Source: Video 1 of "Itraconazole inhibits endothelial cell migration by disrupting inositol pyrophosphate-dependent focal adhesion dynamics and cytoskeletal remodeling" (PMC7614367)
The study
The authors use cultured human umbilical vein endothelial cells (HUVECs) and mouse embryonic fibroblasts to study how the antifungal drug itraconazole, also being tested as an anti-angiogenic agent, acts on the actin cytoskeleton, focal adhesions and cell movement, and whether the kinase IP6K1 and its product 5-InsP7 are involved.

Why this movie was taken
It is the vehicle (DMSO) control for a matching movie of itraconazole-treated HUVECs (3 µM, 24 h). The cell expresses LifeAct-mScarlet, which labels actin filaments (red on black). Single panel, one channel, live confocal imaging in a glass-bottom dish. The methods give one picture per minute for 30 min; the file has more distinct frames than that implies, so the time per video frame is uncertain. No clock or scale bar is seen in the frames checked. The file order and caption point to the HUVEC control; a separate video shows control fibroblasts.

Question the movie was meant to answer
What do the actin filaments of a control endothelial cell do over the filming period, and where in the cell?

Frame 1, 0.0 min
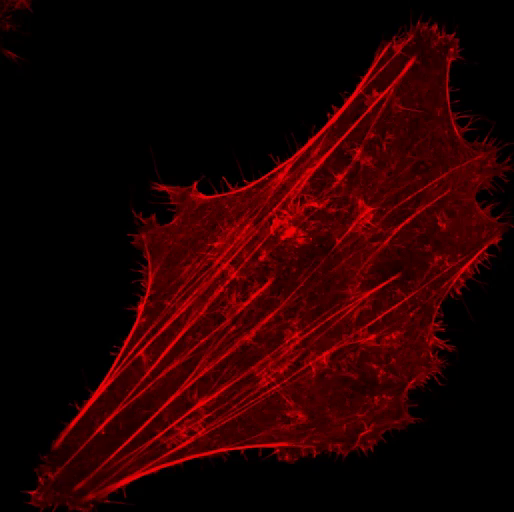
This endothelial cell is held in shape by contractile actin pulling against its attachments to the dish. In such cells, formins and Arp2/3 build filaments, myosin II slides them within stress fibres, and focal adhesions anchor the fibre ends; cofilin and other factors recycle the actin. LifeAct-mScarlet reports only the filaments, so tension, myosin and adhesions must be inferred. As the vehicle control, the cell shows how far this network normally remodels, the baseline for judging itraconazole.

The cell starts well spread and strongly bundled. Long, nearly parallel stress fibres run along its axis and converge on one narrow pole, while several end separately within the broader body, probably at adhesions beneath it. Thick bundles line the inward-curving free edges between protruding corners, as expected where contractile tension pulls the margin in between anchored points. Short spikes fringe the corners and the scalloped broad side; they could be filopodia or retraction fibres, which one frame cannot separate. Tangled actin patches, the largest near the cell centre, lie among the fibres and may be small ruffles or microspikes on the upper surface, or filaments around internal membranes. No broad, smooth lamellipodium marks a clear front, so its direction of travel, if any, is still open.

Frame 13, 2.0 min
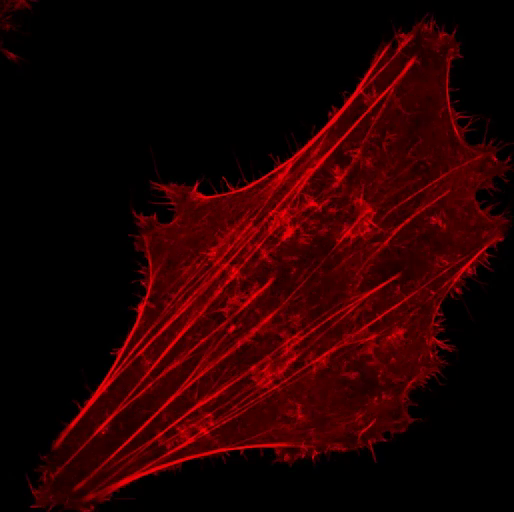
The cell is reshaping its small actin structures within about two minutes while its load-bearing framework holds still. The long stress fibres and the bundles along the concave edges keep their courses and end positions, which suggests that adhesions are holding and tension is nearly balanced. Individual actin subunits could still be exchanging within them: in other work, stress-fibre actin is replaced with a time constant of about 5 min (PMC9639824), and LifeAct shows only where filaments are. One central fibre looks thinner along its middle, possibly from local filament loss or a slight change in focus.

The tangled patches, by contrast, change shape: the largest central one loosens and dims, its neighbour spreads, and another among the lower fibres becomes denser, while a thin strand beside it disappears. This favours short-lived ruffles or microspikes over stable cages around organelles, probably through rapid assembly and cofilin-driven disassembly. Fine spikes also lengthen at the narrow pole and lower margin, probably filopodia, yet the cell outline barely moves. New images arrive about once a minute, as the stated interval predicts, so faster changes would be missed.

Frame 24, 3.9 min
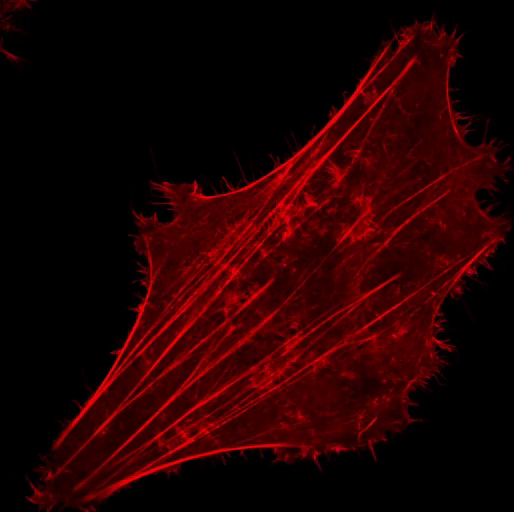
The cell keeps dismantling and rebuilding its small actin assemblies without altering the framework that holds its shape. The patch beside the upper central fibres opens into a fan of short spikes, as a ruffle folding or a cluster of microspikes splaying would look. Its larger neighbour loses its dense core and breaks into a loose mesh, while small patches toward the scalloped side fade. Gain and loss in different places fit local assembly and disassembly better than a focus shift alone, although the dimmer centre could partly reflect one. The change arrives in a single step between images, so its speed is unresolved.

Small dots and a few possible rings now stand out between the central fibres. They may be patch remnants or actin on endocytic vesicles, which LifeAct alone cannot distinguish.

The stress fibres and concave edge bundles keep their courses and ends, so their anchorage probably still holds. Tip spikes at both poles rearrange, but neither pole visibly advances.

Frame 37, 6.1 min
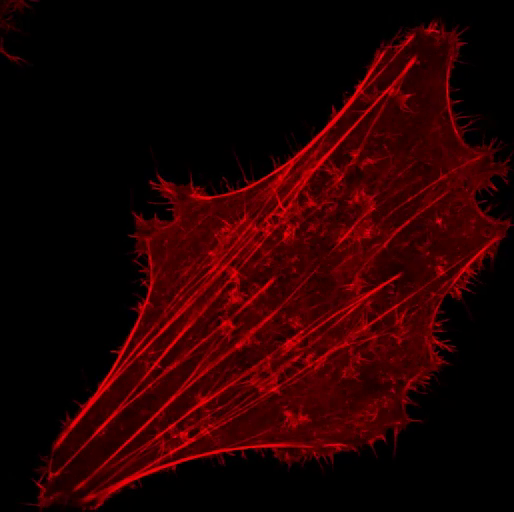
The cell now carries star-shaped actin clusters across much of its body, most likely bundled microspikes or small folds of the plasma membrane. Patches first fade, then many spiky clusters appear together in one step. The stress-fibre ends dim by about a fifth and recover with them, while the fibres' middle lengths hardly change. Fibre ends are normally held at adhesions on the dish, so the focal plane probably rose briefly and returned, and clusters that follow the ends probably lie low in the cell rather than on its upper surface. Real turnover continues, though: by the end, the dense patch over the upper central fibres has loosened into small loops while neighbouring clusters keep their form. Several clusters straddle stress fibres without following or bending them, which favours a separate membrane network, probably built by Arp2/3 or formins and bundled by fascin, over fibre fragments.

Near the lower margin, a short filament gives way to a ring that then vanishes, perhaps a closing ruffle or a macropinocytic cup; no uptake is shown.

The main fibres keep their courses, so tension probably stays balanced. The actin bundle along the lower concave edge reaches farther toward the broad side, and the fringe at the narrow pole thins and pulls in slightly, too little to call migration.

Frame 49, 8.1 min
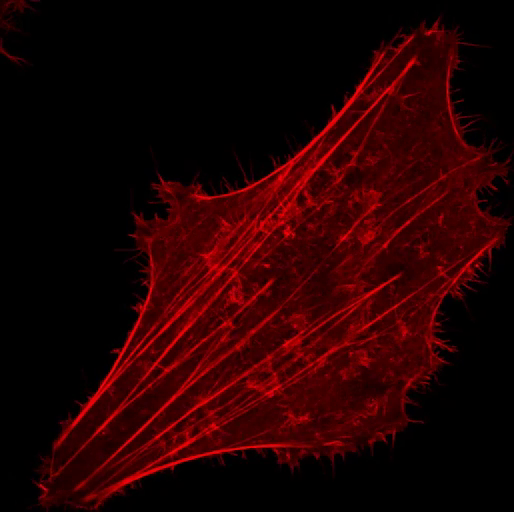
The cell is converting many of its spiky actin clusters into rounder, looser forms, so the surface network keeps turning over without the stress fibres being rebuilt. Right of the central fibres, two spiky patches open into rounded, frilled shapes. A cluster between the fibres curls into a loop, and the compact star below it almost disappears, while actin gathers into a dense patch along the upper flank of the bundle. These opposite changes between neighbours, with the fibres equally sharp, argue for real turnover more than refocusing. Microspikes may be merging into small circular ruffles as Arp2/3 branching gains on bundling, but LifeAct cannot show which nucleator acts.

Long, thin spikes project from the upper pole and the left-hand corner. The margin behind them has not retreated, which favours growing filopodia over retraction fibres.

The far end of the lower edge bundle dims, partly reversing its earlier extension. The main fibres keep their ends, so anchorage probably still holds, and the cell does not travel.

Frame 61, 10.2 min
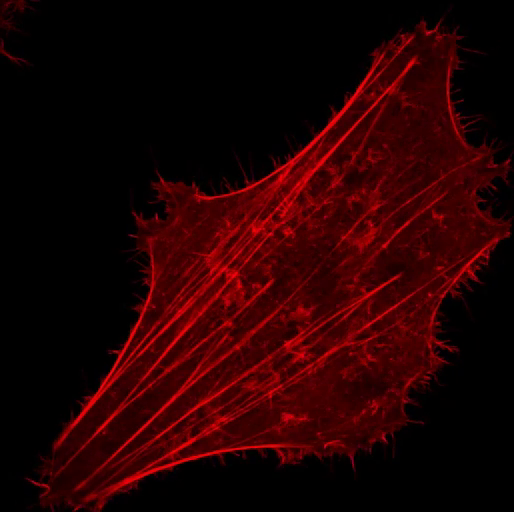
The cell is dissolving some surface actin clusters while condensing others nearby, so the rounding seen earlier was a passing stage rather than a lasting conversion. The frilled patch among the lower fibres first spreads, then thins to a faint, ring-like remnant, and the upper of the two rounded patches beyond the central fibres breaks into fragments. Meanwhile the loop between the fibres fills in and spreads toward the neighbouring bundle, and two clusters nearer the cell centre tighten into spiky stars. Such opposite fates fit short-lived ruffles or microspikes, each probably following its own balance of nucleation, bundling and cofilin-driven disassembly.

At the narrow pole a long, curved spike grows outward while the margin behind it stays put, which favours a filopodium. The thin spike at the left-hand corner is largely lost, while the long one beside the upper pole swings to a new angle without much change in length. The margin follows neither, so these protrusions are exploratory rather than the start of advance. The stress fibres and concave edge bundles hold course, consistent with continued anchorage under tension.

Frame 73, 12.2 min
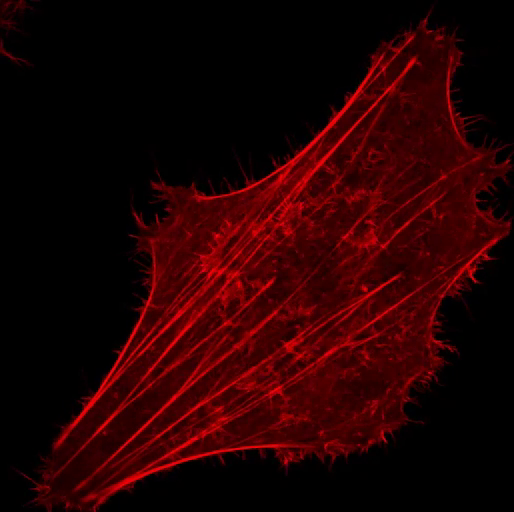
The cell is building new actin protrusions along its central stress fibre bundle while nearby clusters dissolve, so surface assembly shifts from place to place rather than rising everywhere. The dense patch on the bundle's upper flank first sprouts a few spikes, then widens into a comb-like row. Just up the bundle, one cluster fills in and then disperses as its neighbour expands into a spiky mass across the fibres. This could be local nucleation spreading through adjacent membrane, though a travelling actin wave is not demonstrated. Meanwhile the compact patch below the cell centre fades to a faint mesh, probably as disassembly overtakes assembly.

At the narrow pole the curved spike is replaced by a thinner, straighter one at a different angle. Such quick replacement without retreat of the margin there fits filopodial probing.

The main stress fibres keep their courses, but the left-hand corner is starting to give way. Its lower lobe thins, leaving curved spikes outside, and the concave edge below it has crept inward by nearly 1% of the cell's length since the start. The cell is probably losing attachments there, although adhesions are not labelled.

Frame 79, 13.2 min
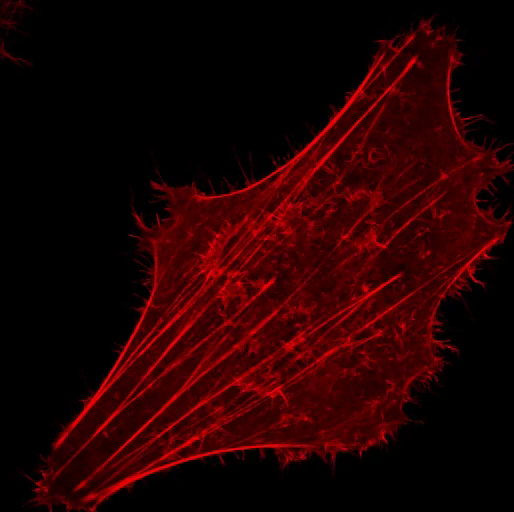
The cell moves its surface actin assembly on again: the spiky mass that had grown across the central fibres loosens and dims, while the comb-like row on the bundle's flank reaches further up it and its separate teeth blur into a curved, fringed band. This looks like microspikes merging into a small ruffle, probably as new branched filaments fill in between them. Across the cell, the triangular frilled patch collapses into a compact knot with a short hooked strand, as a folding ruffle might. Among the lower fibres, scattered tangles gather into a dense, jagged ridge, and faint ring-like dots appear toward the broad side, of unknown identity. Everything changes in one step, so the order is unresolved, but neighbouring gains and losses again argue against refocusing alone.

The long spikes at the narrow and upper poles shorten without the margin following, as expected of exploratory filopodia. The stress fibres hold course, but the left-hand concave edge slides slightly further inward near its corner, to just over 1% of the cell's length from its start, with spikes left outside. Tension in the edge bundle is probably winning over weakening attachments at that corner.

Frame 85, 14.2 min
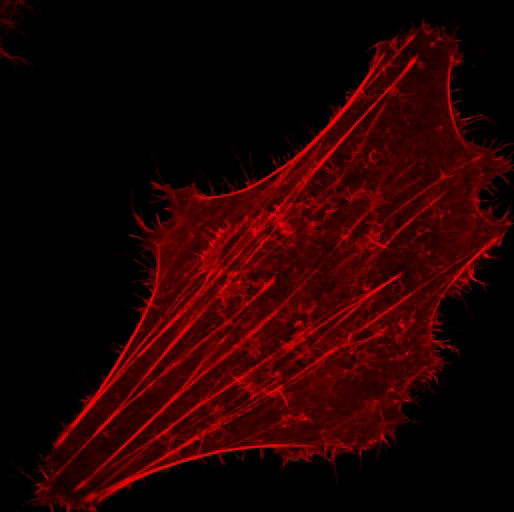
The cell shifts its surface actin assembly up the central stress fibre bundle again. The spiky mass there, which had loosened, re-forms as a dense cluster across the fibres, while the fringed band on the bundle's flank thins at its base and shows separate teeth again. The merger into a ruffle that I suggested earlier was therefore brief at most, and bundled microspikes fit better. Among the lower fibres, the jagged ridge breaks into fainter pieces, and a small hooked knob rises beside the neighbouring patch, perhaps a new fold of membrane. The knot across the cell also loosens, its hooked strand thinning. Disassembly probably overtakes nucleation at some sites while assembly resumes at others, but the single-step change hides the order.

The stress fibres keep their courses and ends, so their anchorage probably holds. The left-hand concave edge moves inward again, to about 1.5% of the cell's length from its start. The shift is greatest near its corner and fades toward the narrow pole, so the edge swings in from the corner rather than bowing between fixed ends. Attachments at that corner are probably yielding to contractile pull while the pole end holds; the cell does not migrate.

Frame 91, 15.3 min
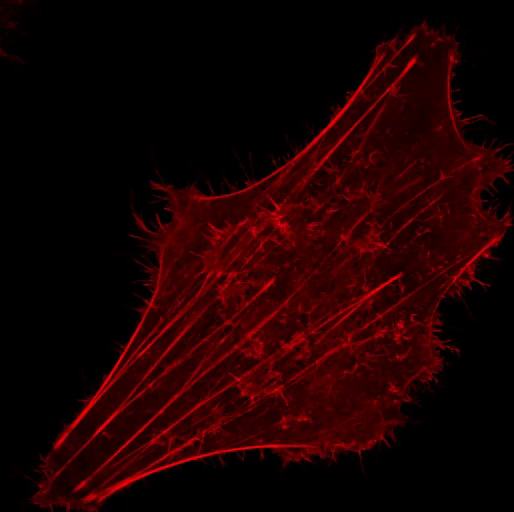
The cell is breaking its fringed actin band into separate spikes while other surface clusters tighten, so assembly keeps moving between sites. On the flank of the central bundle the band's dense base is lost, leaving a few splayed spikes, and the cluster just above it sends out longer rays, which again favours bundled microspikes over a smooth ruffle. Among the lower fibres the hooked knob vanishes as the patch beside it condenses, perhaps a fold collapsing, and branched strands appear across the fibres toward the narrow pole.

The central stress fibres dim by about a quarter along their middle lengths, and some stretches almost disappear, while their ends and the surface spikes stay crisp. Since such ends normally sit at adhesions on the dish, a focal plane slightly closer to the dish probably explains this better than wholesale disassembly. It also hints that the spiky clusters lie low in the cell.

The left-hand concave edge moves further inward just below its corner, and the lower part of the broad side recedes slightly. The spikes outside the left-hand edge keep their outer tips in place as the margin leaves them, as retraction fibres do, which fits a local pull by contractile actin. The narrow pole's fringe also shortens, without migration.

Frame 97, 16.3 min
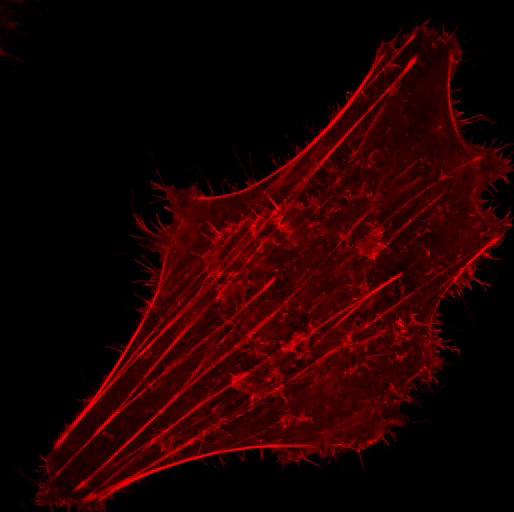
The cell is condensing some surface actin clusters and dissolving others, and the stress fibres outlast both. The splayed patch beyond the central fibres draws into a compact, frilled mass, and the patch among the lower fibres, toward the narrow pole, gains a dense knot at one end. Between these sites, a mesh beside the lower fibres almost vanishes while its immediate neighbour becomes denser. The spiky cluster on the central bundle broadens into a curved, looser band, so local nucleation probably flares and fades within neighbouring membrane. It all appears in one step, so the order is unresolved.

Several central fibres regain contrast along their old courses with the same ends, which supports the earlier reading that their dimming was mostly a focus effect rather than disassembly.

The left-hand concave edge makes its largest single move so far, more than 0.5% of the cell's length in about a minute, again greatest below its corner and with its spikes left outside. Movement that keeps its direction whether the fibres dim or brighten is real retraction rather than refocusing. Contractile actin probably drives it as attachments at the corner weaken, though adhesion release is not visible and the poles stay put.

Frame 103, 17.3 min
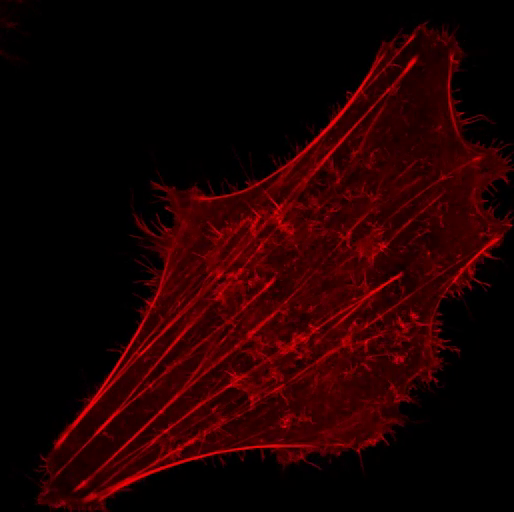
The cell is taking apart several of the dense surface clusters it had just condensed, so compaction was again a passing state. The frilled mass beyond the central fibres loses its compact core, leaving a thin mesh with one small bright tuft. The knot at the end of the patch among the lower fibres opens into fine spikes, and its neighbour nearer the cell centre spreads into a loose, branched tangle. Filament unbundling and cofilin-driven disassembly are probably outpacing nucleation there.

Elsewhere actin accumulates: the patch below the cell centre widens and gains beaded, loop-like strands, and a compact knot brightens near the broad side. The fibres' middles and ends hardly change in brightness, so refocusing can explain little of this remodelling. The main fibres keep their courses and ends.

The left-hand concave edge keeps retracting below its corner and now lies about 3% of the cell's length inside its starting line. Probably only the corner's attachments are failing, because the shift dwindles toward the narrow pole and the cell as a whole does not migrate.

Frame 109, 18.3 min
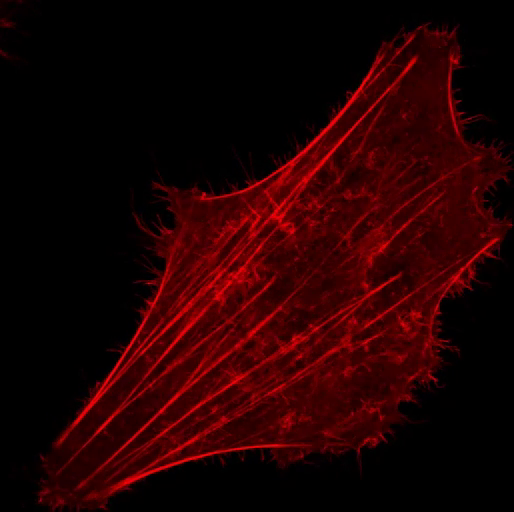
The cell's stress fibres now stand out as continuous cables while its surface clusters fade almost everywhere in a single step, mainly because the focal plane has risen off the dish. The fibres' middle lengths brighten while their ends dim and blur at both poles, as expected if ends anchored at the dish drop out of focus. The central bundle's gain in brightness is therefore not evidence of new assembly. The clusters fade with the fibre ends, which suggests that many lie near the lower membrane rather than above the fibres. Moving actin assemblies are known on the substrate-facing surface of other cells (PMC3206032), although cultured endothelial cells also carry filopodia-like protrusions on their upper surface (PMC2893160).

Some remodelling may still be mixed in. The loops below the cell centre give way to denser actin along the bundle, and the patch beyond the central fibres loses its bright tuft and becomes diffuse, but neither can be separated cleanly from refocusing.

The left-hand concave edge continues to retract below its corner at about its recent pace, leaving spikes outside, while both poles barely move. Local attachment is probably failing there while the main fibres stay anchored.

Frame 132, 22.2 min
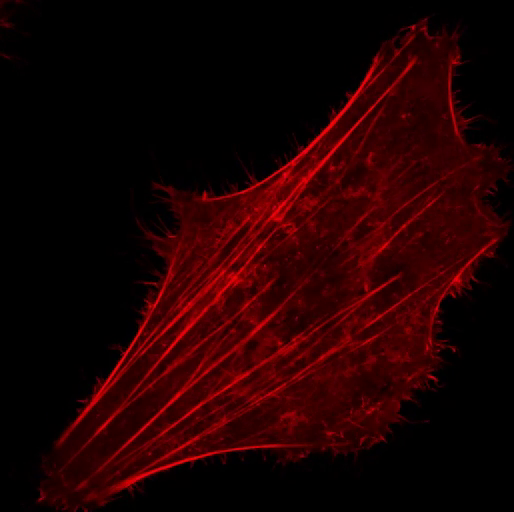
The cell's surface actin network looks thinner still while its stress fibres hold nearly the same courses. The loops and tangles among the lower fibres and toward the broad side fade mainly in the first two of three steps and do not recover. The cluster on the central bundle shrinks to a small tuft, and the patch across the cell becomes a loose ring. Fibre ends at both poles stay dim while the middle lengths stay bright, so the focal plane probably remains above the dish and hides much of the network; the changes of form suggest some real disassembly too. Fibres that stay bright argue against bleaching.

Small dots become clearer between the central fibres, perhaps endocytic actin. A round, actin-poor gap also opens beside a lower fibre and persists, possibly a vesicle or vacuole displacing cytoplasm.

At the upper pole, the margin forms an open mesh of strands and its tip reaches slightly outward, probably a small ruffle or spreading protrusion. Actin also brightens locally on the lower right-hand edge. The left-hand concave edge retracts further but more slowly, to nearly 4% of the cell's length from its start, as if the pull and the remaining attachments were approaching balance. The cell as a whole does not migrate.

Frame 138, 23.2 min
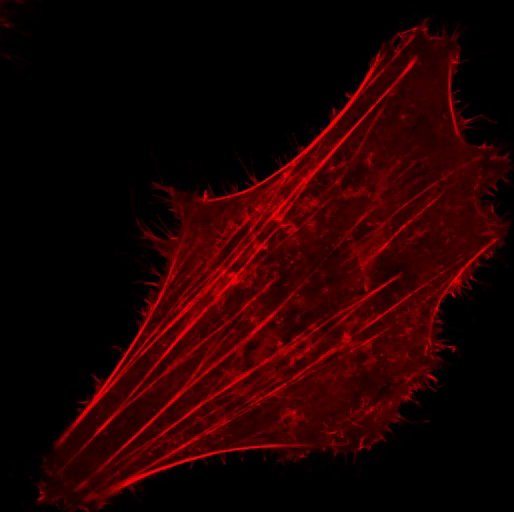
The cell's small surface actin clusters begin to show again, but part of this is probably the focal plane moving back toward the dish. In a single step, a compact knot and several beaded, loop-like pieces appear among the lower fibres, new tufts show along the central bundle, and short comb-like spikes return on its upper flank. Almost every site gains and hardly any loses, and the dim fibre ends brighten slightly more than the middle lengths, as a partial return of focus would produce. Local nucleation and bundling may add to it: the patch across the cell sharpens into a narrow strand, a change of form that fits real remodelling better.

At the upper pole, the open mesh simplifies toward a thin marginal strand, with little further advance of the tip, as expected of a short-lived ruffle. A spike beside the right-hand concave edge lengthens while the margin stays put, favouring a filopodium. The stress fibres keep their courses and ends, so their anchorage probably holds and the cell does not migrate.

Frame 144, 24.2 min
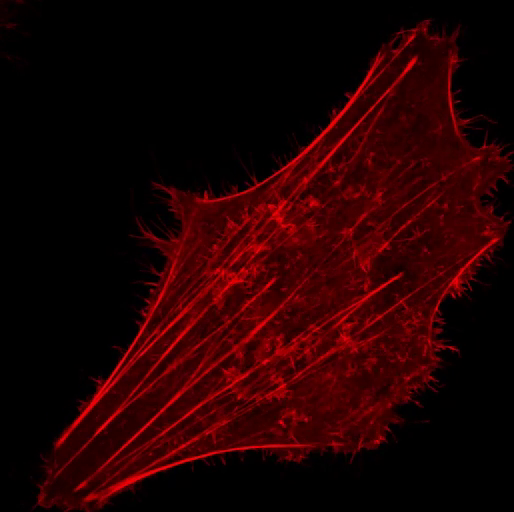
The cell's surface actin network is again prominent over much of its body, and most of this return probably reflects the focal plane settling back near the dish rather than a burst of assembly. Spiky clusters sharpen together along the central bundle and among the lower fibres in one step, then hold their form. Fibre ends at both poles brighten by about a third at the same moment, while the fibres' middle lengths hardly change. Recovery at both poles together favours refocusing over tilt or local actin loss, and the clusters' return with the anchored ends again suggests that many lie near the lower membrane.

Some remodelling seems real. The compact knot on the central bundle opens into a broad, hooked comb of microspikes, and the narrow strand across the cell becomes one side of a triangular frame, perhaps a folding ruffle. Local nucleation and bundling could produce both. Short spikes also sharpen at the right-hand corner without the margin advancing. The stress fibres keep their courses and end positions, consistent with lasting anchorage.

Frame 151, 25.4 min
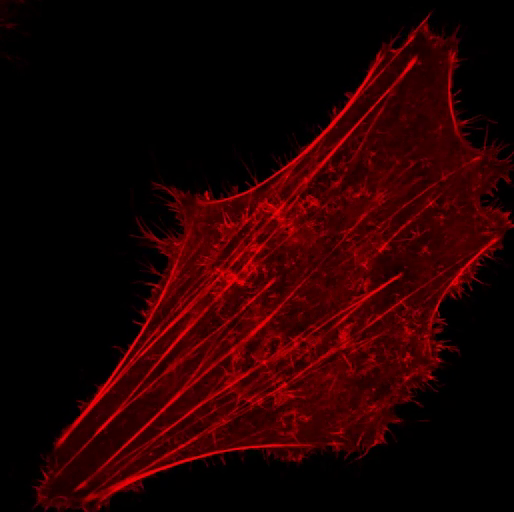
The cell keeps redistributing its surface actin while its main stress fibres hold their courses, so the baseline remains local turnover on a frame that changes slowly. The triangular frame across the cell loses its dense apex and, over two successive steps, fades to scattered fragments, as expected of a collapsing ruffle. Over the same two steps, microspikes on the upper flank of the central bundle lengthen into distinct prongs, and the hooked comb below them condenses into a knot. Among the lower fibres, actin rearranges into loops around a dark gap, while the cluster toward the narrow pole throws out rays, then loosens. Because these neighbours gain and lose in opposite directions while the fibres stay sharp, assembly and disassembly probably explain more of this than refocusing.

At the upper pole, a straight spike shoots outward in the second step, in line with the marginal bundle, while the margin behind it barely moves. A filopodium fits best. The lower edge bundle dims at its far end. The left-hand concave edge still creeps inward near its corner, and the neighbouring upper concave edge has begun to follow slightly, probably because the two share that weakening corner. The cell as a whole does not migrate.

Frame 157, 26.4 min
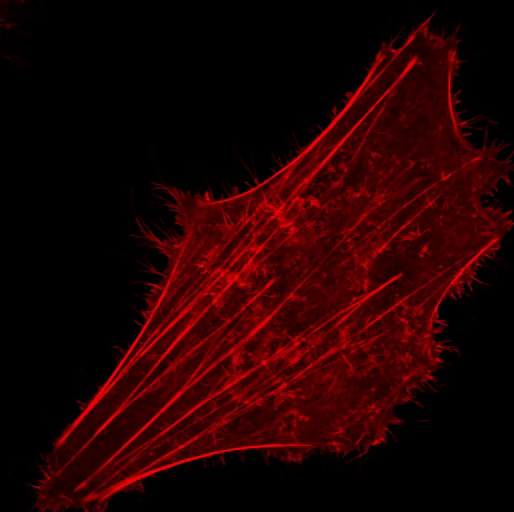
The cell dissolves one set of surface clusters while actin gathers in others beside them, with the main stress fibres in place throughout. The knot on the central bundle, which had just condensed, loosens into a ragged, branched spread that reaches further down the bundle and onto its flank, so compaction was again short-lived. Among the lower fibres, the loops around the dark gap give way to denser clumps, while the patch just beyond them loses its bright core. Across the cell, where the triangular frame had collapsed, a small ring-like knot and short spikes sharpen, perhaps nucleation restarting near the same membrane. The change is a single step, so the order is hidden, but these opposite fates beside equally sharp fibres fit local turnover better than refocusing.

A spot on a fibre near the right-hand corner also brightens, possibly a small overlapping cluster; a similar one showed there earlier. The upper-pole spike persists and tilts slightly, and a thin spike lengthens at the narrow pole, without either margin advancing. The main fibres' anchorage probably holds, although the left-hand corner edge continues its slow retreat.

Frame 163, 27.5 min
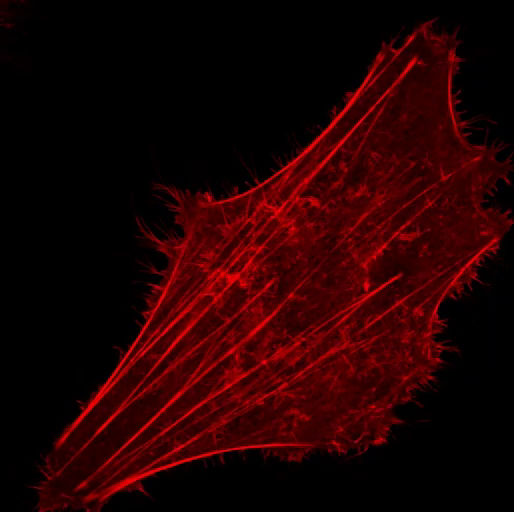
The cell disperses surface actin among its lower fibres while concentrating it at a few other sites, again without disturbing the stress-fibre frame. The dense clumps among those fibres, formed only recently, lose their cores and spread into a faint mesh, probably as disassembly overtakes nucleation. Beside the free end of a long lower fibre, actin instead tightens into a bright, knotted strand along the border of an actin-poor area. Nearby, the small ring-like knot gives way to a short frilled bar, perhaps a new microspike row or fold. On the central bundle, the ragged spread thins while the cluster on its flank condenses. All this arrives in one step, but such mixed outcomes beside sharp fibres favour local turnover over refocusing alone.

The upper-pole spike shortens and its tip now points sideways, as a spike lengthens beside the narrow pole. Neither margin follows, which fits exploratory filopodia; the main fibres keep their ends, so anchorage probably holds.

